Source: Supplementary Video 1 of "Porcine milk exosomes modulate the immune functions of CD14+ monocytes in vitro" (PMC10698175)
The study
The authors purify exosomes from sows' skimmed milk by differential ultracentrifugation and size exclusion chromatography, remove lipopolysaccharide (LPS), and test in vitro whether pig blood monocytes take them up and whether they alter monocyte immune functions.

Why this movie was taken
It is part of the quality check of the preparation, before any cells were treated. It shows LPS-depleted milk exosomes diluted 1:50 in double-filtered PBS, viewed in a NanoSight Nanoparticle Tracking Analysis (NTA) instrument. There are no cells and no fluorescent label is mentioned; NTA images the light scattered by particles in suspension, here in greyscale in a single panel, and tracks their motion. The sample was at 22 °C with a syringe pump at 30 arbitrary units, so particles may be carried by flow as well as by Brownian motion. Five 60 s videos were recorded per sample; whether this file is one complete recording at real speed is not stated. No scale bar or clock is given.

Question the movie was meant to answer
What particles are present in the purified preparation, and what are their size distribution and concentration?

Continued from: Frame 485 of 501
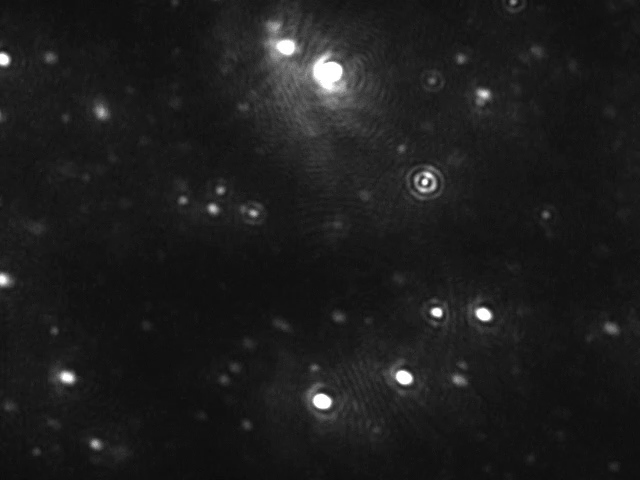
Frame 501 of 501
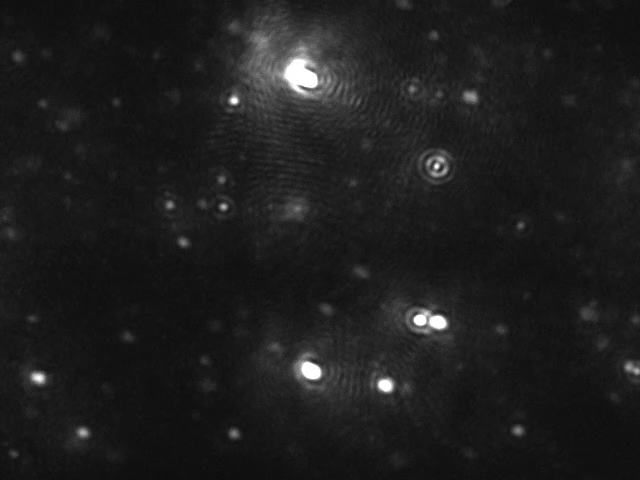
The milk particles remain dispersed to the last frame, still carried by flow and jostled by heat. Downstream, a strong scatterer catches up with a ringed neighbour until their images just touch. The recording ends before they separate or stick, but if the field is about 100 µm wide, their centres are still roughly 3 µm apart, too far for two touching exosomes.

The loose central group does not tighten: one member moves off across the drift, mostly late, while another barely advances, supporting chance convergence. The many-ringed particle moves upstream and sideways again. The step is within the range of a random walk about its slow mean drift, so it does not demonstrate a local current.

In the long-lived upstream pair, one body repeatedly dims and recovers before fading into diffuse glow, so the tether question stays open. Its partner shrinks and swells within a few frames, too fast for growth.

The preparation therefore appears heterogeneous without visible general clumping. Jitter differs between well-tracked particles by more than tracking error, which points to mixed sizes, but brightness predicts it only weakly. The size distribution and concentration need the pooled, calibrated tracks, and scattering alone cannot show which particles are exosomes.

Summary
Milk exosomes are nonliving, membrane-bound carriers released by cells. In this suspension, water collisions make particles diffuse, probably while pump flow carries them. Smaller particles should diffuse more, so NTA can derive hydrodynamic size from tracks.

No clock is shown, so times are frame numbers. Frame 1 shows dozens of dispersed, unequal scatterers. Shared drift with individual wandering is clear by frame 55 and stays fairly steady to frame 501. Well-tracked particles differ roughly two-and-a-half-fold in how strongly they diffuse, more than tracking error would give, but the strongest scatterers diffuse only about a fifth less than faint ones. Ringed, out-of-focus particles drift on average at about three-quarters of the speed of smooth ones, probably because they lie at slower depths; individuals often break the pattern. Distant particles jitter independently, so brief reversals are mostly thermal. Close pairs repeatedly merge and separate; the closest upstream encounter joins around frames 365-417 and resolves by about 420. Particles brighten and fade too quickly for growth, probably through changing illumination, depth, orientation or interference. At frame 501 the preparation remains dispersed, with no general clumping.

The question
The movie answers this partly. It shows many separate particles of very unequal scattering (frames 1, 261 and 501), and their unequal diffusion supports mixed sizes more directly than brightness does. If the field is about 100 µm wide and the file runs at 25-30 frames per second (neither is stated), the typical diffusion would correspond to roughly 140-170 nm, near the upper end of the exosome range. Separating pairs (frames 119-183, 333-347 and 420) argue against widespread aggregation. A few very strong scatterers (frames 1, 347 and 399) may be large vesicles, aggregates or casein remnants, or ordinary particles in the brightest part of the beam.

It does not give a calibrated size distribution or concentration. Those require scale, frame rate, drift correction, the sampled volume and the 1:50 dilution factor, pooled across recordings. Glare and flicker could bias detection. Scattering cannot identify exosomes or confirm LPS removal.

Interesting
First, rare, very strong scatterers recur (frames 1, 261 and 399), but the longest-tracked of them diffuses almost as fast as a typical particle, while another diffuses about half as fast. Some may therefore be larger particles, others merely well lit. Their presence is clear, their identity unknown. Caseins resemble milk vesicles in size and outnumber them (PMC8449126). Cryo-electron microscopy, casein and exosome-marker immunolabelling, and NTA after citrate (which disrupts casein micelles) or detergent (which lyses vesicles) would help.

Second, the upstream pair stays close from about frame 281 until one member fades near frame 490, merging and parting more than once and ending far wider apart than at its closest. The two jitter almost independently once resolved, so shared flow is much likelier than a tether; confidence in tethering is low. Stopped-flow three-dimensional tracking and a dilution series could separate these.

Third, the many-ringed particle advances well under half as far as the average drift between frames 119 and 501, too little for chance alone, while its centre changes shape. It probably sits in slower flow at its depth; whether it is an irregular tumbling particle or moves through focus is unclear. Stopped-flow depth imaging, depolarised light scattering and cryo-electron tomography could test local flow, tumbling and shape.

